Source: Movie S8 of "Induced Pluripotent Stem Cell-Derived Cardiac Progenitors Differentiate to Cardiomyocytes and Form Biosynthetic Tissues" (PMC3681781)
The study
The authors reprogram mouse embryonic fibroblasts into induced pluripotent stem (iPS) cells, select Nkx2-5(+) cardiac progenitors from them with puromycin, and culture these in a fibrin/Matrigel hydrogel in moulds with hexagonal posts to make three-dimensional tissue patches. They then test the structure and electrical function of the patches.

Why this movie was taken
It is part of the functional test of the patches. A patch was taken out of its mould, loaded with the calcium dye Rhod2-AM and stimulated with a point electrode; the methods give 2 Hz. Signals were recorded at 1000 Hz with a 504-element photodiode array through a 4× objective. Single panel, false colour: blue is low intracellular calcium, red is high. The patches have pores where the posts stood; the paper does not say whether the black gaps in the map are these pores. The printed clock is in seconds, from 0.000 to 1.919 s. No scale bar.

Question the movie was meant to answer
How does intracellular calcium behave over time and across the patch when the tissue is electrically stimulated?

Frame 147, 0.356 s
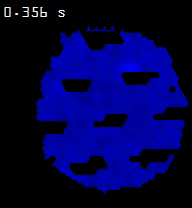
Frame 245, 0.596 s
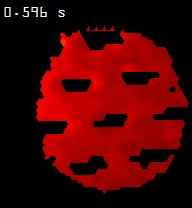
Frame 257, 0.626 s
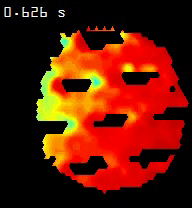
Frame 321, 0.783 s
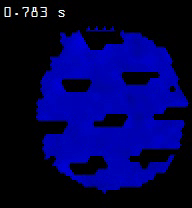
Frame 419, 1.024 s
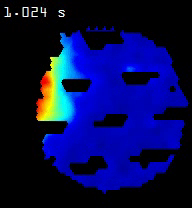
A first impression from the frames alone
One border spot may keep a slower rhythm of its own, about 0.65 to 0.7 s, inside tissue driven every 0.5 s. Seen: the spot rises alone in diastole, peaking near 0.341 s. It rises again from about 0.99 s and levels off near 1.014 s, ahead of the third front. It rises once more during the fourth recovery, peaking near 1.70 s while its surroundings fall. These events are about 0.67 and 0.69 s apart, so the notes' 'erratic' timing could be a slower, unlocked rhythm. The isolated events at 0.341 and 1.70 s each last roughly 0.1 s, similar to a calcium transient. The spot also changes its relation to the paced wave: it lags its neighbours in the first beat (frames 23 to 25) and reads high before the front in the third (frames 419 to 425). Nothing spreads from it. Inference: a poorly coupled cell cluster could fire or release calcium on its own clock and respond differently to each wave depending on its phase. Three events are too few to prove a rhythm. A weak border detector, normalised so that slow noise is enlarged, remains a strong alternative.

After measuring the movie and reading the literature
One spot flickers off-beat in paced heart tissue
In one recording of a lab-grown patch of mouse heart tissue driven twice a second, one tiny spot beside a gap showed three extra rises of the calcium signal out of step with the drive, about 0.68 seconds apart, but three events in one recording cannot show that it keeps its own rhythm.

What is missing comes first. Whether this spot has a clock needs a longer raw trace, a change of pacing rate, and a recording with contraction blocked or with voltage. None exists here, and the paper has no second calcium movie. The cause is untested.

What is seen is solid but small: 3 events at 1 spot in 1 patch. The patch is driven every 0.5 s and a calcium wave crosses it four times. On the upper edge of the second gap the signal also rises alone, peaking at 0.341, 1.014 and about 1.70 s. The first rise is 24 times the spot's quiet noise; the third is the largest beat-to-beat deviation in the map. Because the second rise precedes the third wave, the spot reaches half-level 5.5 ms early in that beat, against a field scatter of 0.57 ms.

Some measurements go against the finding. One detector run over every pixel found only this spot in the first diastole, and in the second only this spot and the paced front. But at 1.25-1.265 s, as the third recovery ended, five other regions crossed the same threshold together. Those look patch-wide, yet they show the map is not free of flicker. The 'lag in the first beat' is ordinary, and the low end of the colour scale is compressed.

The rhythm is not shown. The intervals are 0.671 and 0.686 s at half-rise. Random events agree within 20 ms in 3.6% of draws, but the test was chosen after looking. The events fall about 0.29, 0.47 and 0.155 s after the preceding wave, so no fixed delay explains them, and the last starts when just-excited cells should be refractory (inference). The paper's monolayers beat spontaneously at 1-2 Hz, which fits 1.47 Hz.

I favour a poorly coupled cell group making its own transients, about 45%, with irregular calcium release next (30%) and movement after that (18%). The contraction movies cut both ways: in S3-S6, 1731 of 1732 strongly varying blocks share one rhythm. That weakens the idea of independent edges, and equally the idea that ordinary edge movement gives off-beat signals.

The paper reports uniform, uninterrupted propagation; Fig 7H stops at 200 ms, before the first event, and Fig 8 shows gap junctions between pores. The nearest work I opened, PMC6062622, shows off-beat calcium waves in paced trabeculae under drugs. What remains new is one undrugged example in an engineered patch, with two similar intervals.

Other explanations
1. Irregular spontaneous calcium release in overloaded or damaged edge cells, no clock (about 30%). For: known in multicellular muscle (PMC6062622); the three events differ in shape and size; intervals not identical. Against: +0.13 s after a wave is early for release that must wait for store reloading (inference). Not separable from the best explanation with this movie.
2. Local movement, focus or light artefact (about 18%). For: pore edges move most in S3-S6; the passages read, and a search of the paper for 'blebbistatin' and 'motion', give no motion control; normalisation enlarges small signals. Against: edges there move with one rhythm, which predicts beat-locked change; these events come at three phases. Movement was not measurable in S8 itself.
3. Detector noise or display effect (about 7%). For: border detector; compression hides low-level noise; 5 other regions pass the same threshold at 1.25-1.265 s. Against: quiet SD 0.0060, 76th percentile of border pixels (median 0.0052); those other hits are simultaneous and patch-wide, unlike the spot's events; peak column moves by more than noise in one detector would suggest.
4. Stimulus artefact: event 2 starts near a stimulus, but events 1 and 3 do not, and beats 1, 2 and 4 show none. Rejected as a common cause.

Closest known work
Nearest: PMC6062622 (opened, passages): Rhod-2 loaded rat trabeculae paced at 1 Hz; with caffeine and isoproterenol, calcium waves appear between beats in four of six cells, at first asynchronous. Same: local off-beat calcium in paced multicellular muscle. Differs: drug-induced, single-cell scale, tends to synchronise. Left as new: one undrugged example beside a gap in an engineered iPS patch, with two similar intervals.
PMC4452796 (opened, passages): neonatal rat monolayers; weaker coupling is said to bring out each cell's own rhythm. Differs: unpaced, propagating sites.
PMC9970973 (opened, passages): iPS-derived with adult myocytes; only some adult cells couple. Differs: co-culture, no off-beat spot under pacing in the passages read.
PMC5299411 (opened, passages): fibrin patches of pure mouse ES cardiomyocytes did not form a functional syncytium. Differs: no off-beat site found in the passages read.
PMC12666964 (search opening only): clinical parasystole; varying coupling with a constant interval, whole heart.

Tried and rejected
First traces at wrong coordinates, inside the gap, discarded. Noise tested by quiet SD and by one detector over all pixels, which also found a patch-wide flicker at 1.25-1.265 s. Beat-to-beat deviation of each pixel. Spread of event 3 not established. Independent edge rhythms in S3-S6: not found. Absolute amplitudes not used: compressed scale. Ten literature searches found no report in an engineered patch; they match titles and abstracts only.

